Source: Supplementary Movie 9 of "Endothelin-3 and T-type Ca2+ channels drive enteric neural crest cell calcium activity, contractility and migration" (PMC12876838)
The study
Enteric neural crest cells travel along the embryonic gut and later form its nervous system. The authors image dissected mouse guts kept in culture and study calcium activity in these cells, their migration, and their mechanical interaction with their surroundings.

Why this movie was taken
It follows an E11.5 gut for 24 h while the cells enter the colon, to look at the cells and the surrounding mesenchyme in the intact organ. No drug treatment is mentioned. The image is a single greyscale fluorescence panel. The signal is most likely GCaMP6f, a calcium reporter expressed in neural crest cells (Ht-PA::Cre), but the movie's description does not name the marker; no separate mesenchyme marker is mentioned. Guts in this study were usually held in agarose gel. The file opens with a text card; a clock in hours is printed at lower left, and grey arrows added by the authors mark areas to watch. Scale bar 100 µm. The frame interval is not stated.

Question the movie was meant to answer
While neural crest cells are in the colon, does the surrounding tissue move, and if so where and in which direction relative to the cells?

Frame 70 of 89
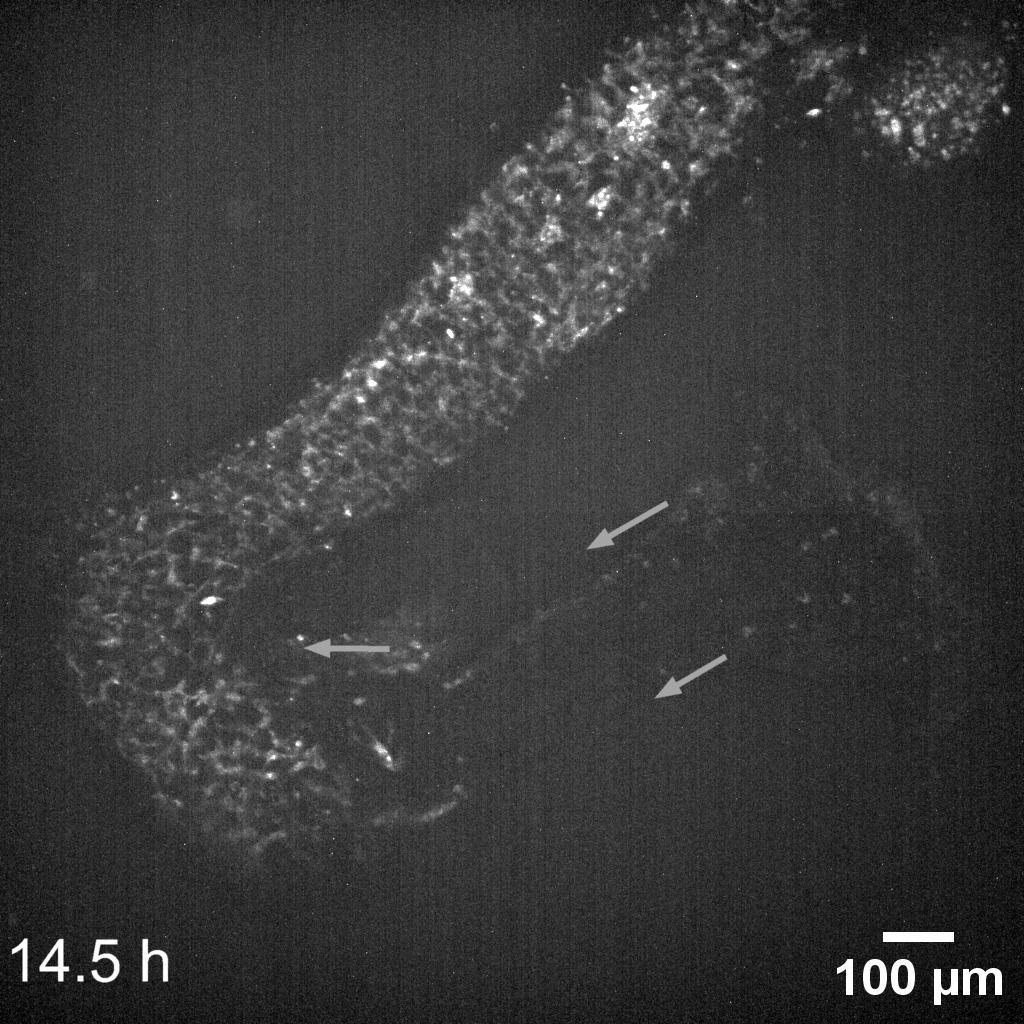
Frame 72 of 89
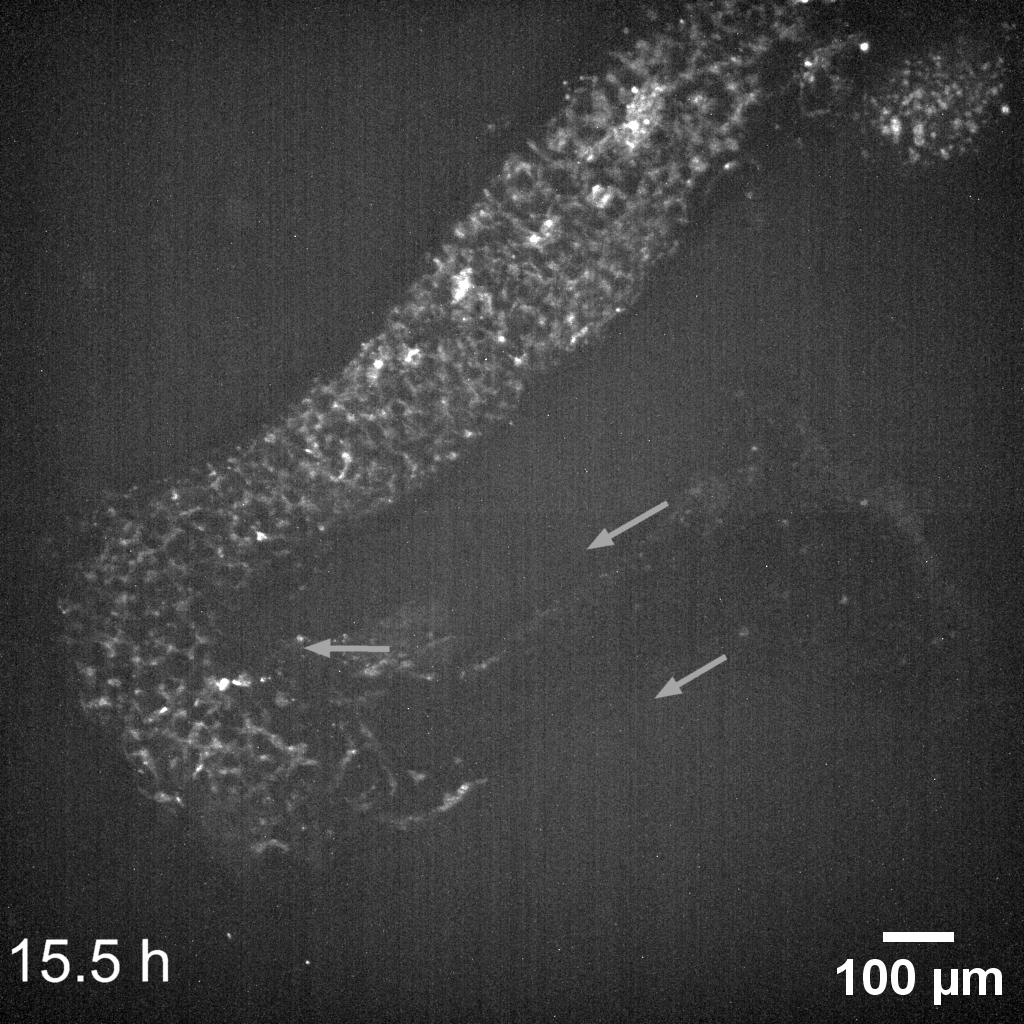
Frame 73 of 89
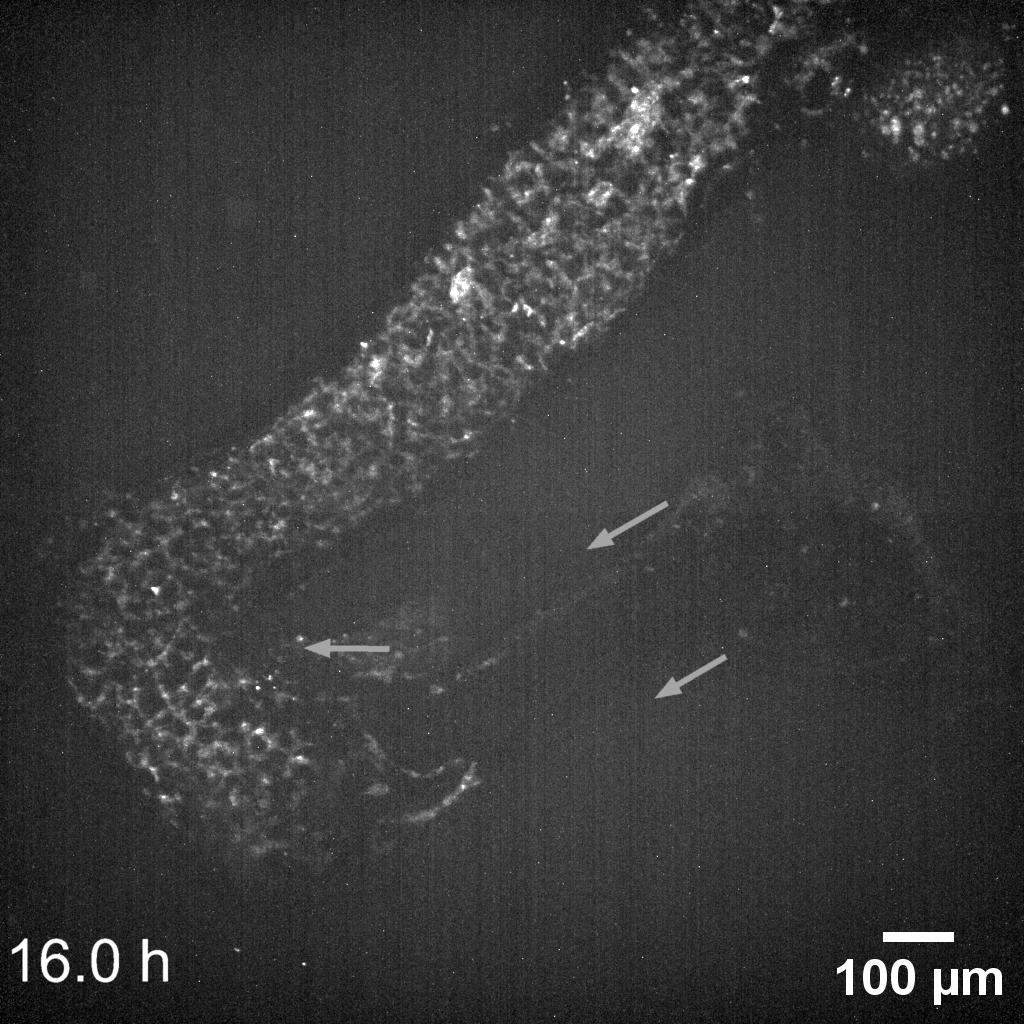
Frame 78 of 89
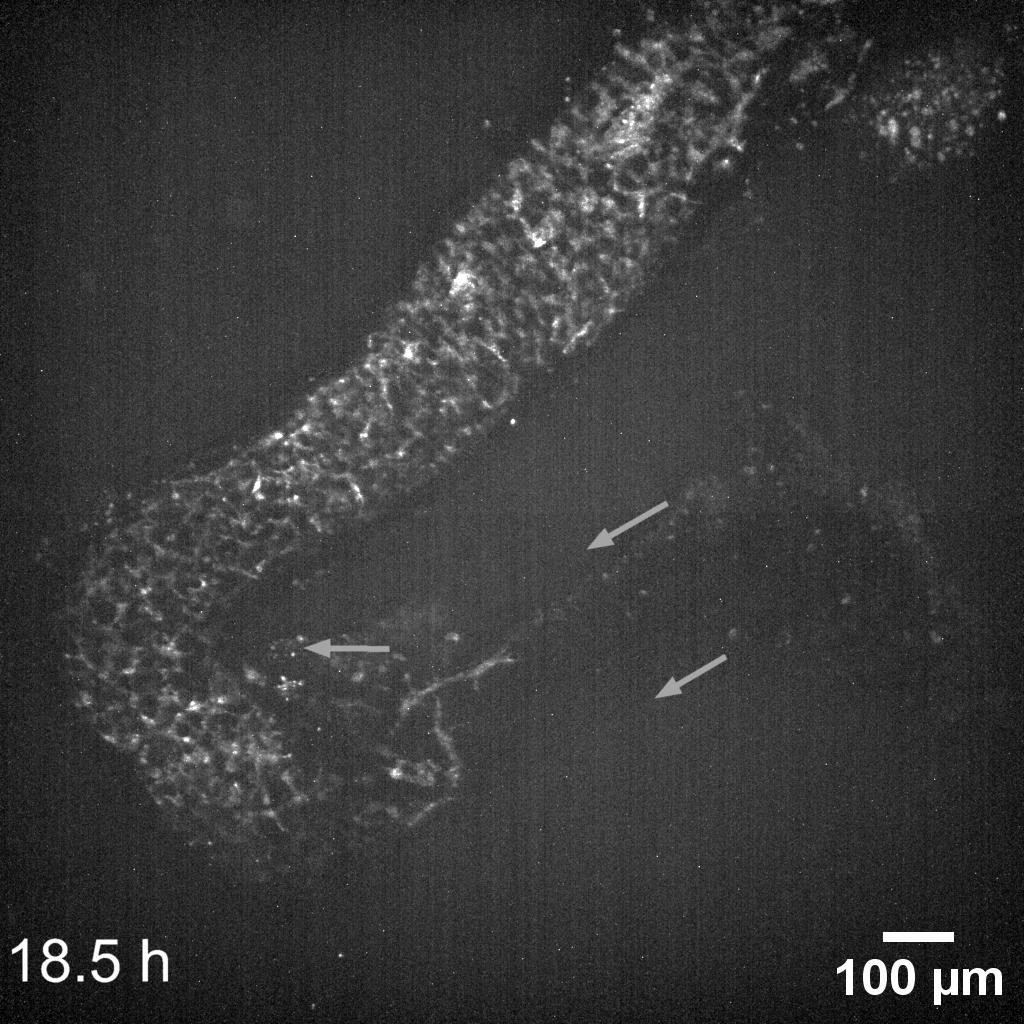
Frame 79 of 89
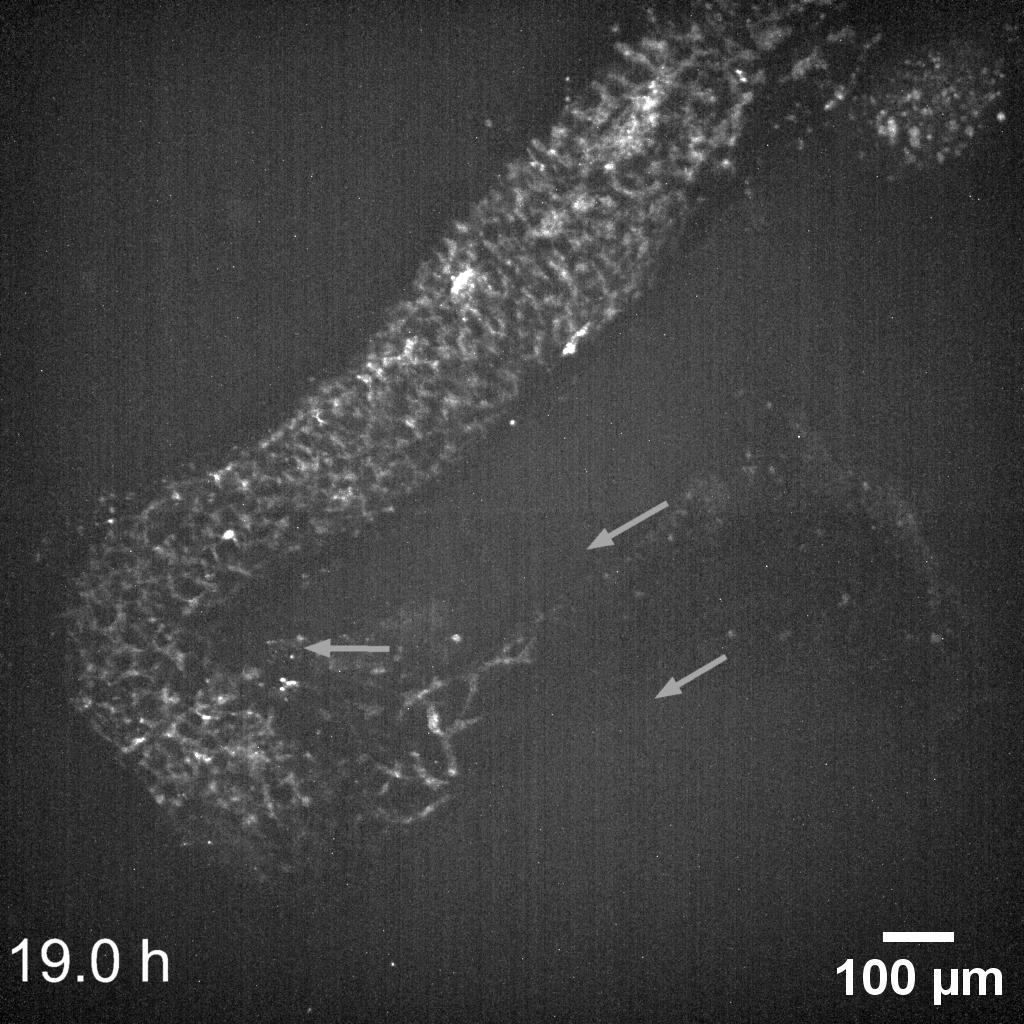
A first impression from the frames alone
Backward tissue motion is too abrupt in space to be a simple smooth backflow. Seen: the lower-arrow landmark creeps about 45 µm toward the caecum over 9.5 h. A speck only about 140 µm more distal shows little net shift, and a feature between them moves away from the caecum. Inference: if all three are passive markers at one depth, the first two imply roughly 30% stretch of the intervening mesenchyme (45/140), and the middle one makes the displacement field non-monotonic. Either embryonic mesenchyme is stretched strongly and locally by neural crest traction, or the markers lie in different layers that slide past each other, or at least one is a crawling cell. These alternatives give very different readings of the authors' traction claim.

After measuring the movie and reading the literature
Specks near invading cells drift back unevenly
In one cultured mouse gut, about eight faint specks plus one clear landmark near the invading nerve-precursor cells drift back toward the caecum, while a speck 145 µm beyond the landmark stays put; the feature between them that moves the other way looks like a crawling cell, so it says little about the tissue.

The tests that would settle this could not be run: no dense mesenchymal label, no depth, no crest-free gut, and none of the 4 other movies opened follows a colon for hours. Registering the faint tissue texture also failed, because blank areas look as still as tissue.

The authors say tissue ahead of invading enteric neural crest cells flows backward. The first reader saw three neighbouring features move in three ways, and the pixels bear that out. The landmark creeps 48 µm toward the caecum in 9.5 h, at 4-6 µm/h. A speck 145 µm beyond it jitters without net direction. The feature between them moves about 33 µm the other way in 4 h, then turns back. The still speck excludes stage drift.

The middle feature changes between ring, crescent, bar and blob. It is most likely a motile cell and should not be used as a tissue marker. The landmark is imperfect too: at frame 82 it splits in two with brightness roughly unchanged, so it is probably a cell dividing or breaking up.

Does anything else drift back? With the landmark left out, 12 of 12 moving detections at 190-450 µm went toward the caecum, median 5.5 µm/h. These are only about eight specks. Scrambled frames still gave 8 detections there, 2 toward and 6 away, so the shared direction is the evidence, not the number; several scores are near threshold, and most specks lie on the upper side, away from the landmark's strip. At 450-560 µm, 11 of 13 detections moved away. They include the crawling feature and jitter of the still speck, but also one speck moving steadily away at about 3 µm/h. Removing the crawling cell therefore does not leave a proven smooth fade. Farther out, directions split 16 to 16.

I put the chance of real local tissue drift that ends before about 550 µm at one half. Solitary crest cells are reported to walk randomly (PMC4101823), which favours drift over coincidence. If landmark and still speck share a layer, the tissue between them stretched by 26-39%; sliding layers would look the same. Cause is untested: organ reshaping remains possible, as ileum and caecal bend shift about 10 µm each.

The paper gives the backflow one clause and, in what I read, no measurement; a reviewer could not see it. Its measured traction is in gel, as in an earlier chick study (PMC4757826). What is left as new is a rough drift speed and range from one gut.

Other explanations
(1) Landmark is itself a migrating labelled cell. For: crest-lineage reporter; splits; solitary crest cells occur near the front and some cells move rostrally (PMC4101823). Against: round, no processes, straight and slow (about 5 µm/h; cells there about 25 µm/h or more); solitary cells random-walk; other specks share direction. 0.25. (2) Layers at different depths sliding. For: one greyscale image, unknown projection, depth change at frame 70. Against: nothing measured tests it. 0.25, overlaps the main reading. (3) Organ reshaping or shrinkage in culture not driven by crest cells. For: ileum and caecal bend shift about 10 µm each; authors say samples shrink if not held; one speck moves away distally, as general stretching would give. Against: smaller than 48 µm and differently directed. 0.3 as cause. (4) Drift or splice. Against: distal speck stays put in the same frames. <0.03. (5) Passive tissue with a truly non-monotonic field. For: the distal speck moving away at about 3 µm/h. Against: it lies in another strip, and the middle feature changes shape. 0.1.

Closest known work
Nearest: PMC12876838 (source, opened): same gut backflow stated without numbers; bead velocity field in gel. PMC4757826 (opened, passages): chick enteric crest cells pull collagen gel, measured by particle velocimetry (its Fig. S5, not viewed); gut stress-strain linear to at least about 20%. Differs: gel, not gut. PMC4101823 (opened, passages): mouse colon crest cells move in variable directions, solitary ones random-walk; no tissue motion in the passages read. PMC8222382 (opened, passages): gut imaging in agarose with maximum projection; no backflow found. PMC5902462 (not opened). Left as new: a rough in-gut drift speed and range from one movie.

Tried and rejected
Dense texture registration: dominated by fixed pattern, uninformative. A mean-removed version recovered injected moving texture at 0.3 noise sd but gave no clear motion in tissue: weak evidence against a moving dense texture, though the real texture contrast is unknown. First shift-and-stack run had duplicates of the landmark; redone with de-duplication, persistence rule, scrambled control and injection. Hot pixels: specks are several pixels wide. Landmark before frame 70: below noise apart from one weak hit at frame 53. Middle feature before frame 77: link not secure.

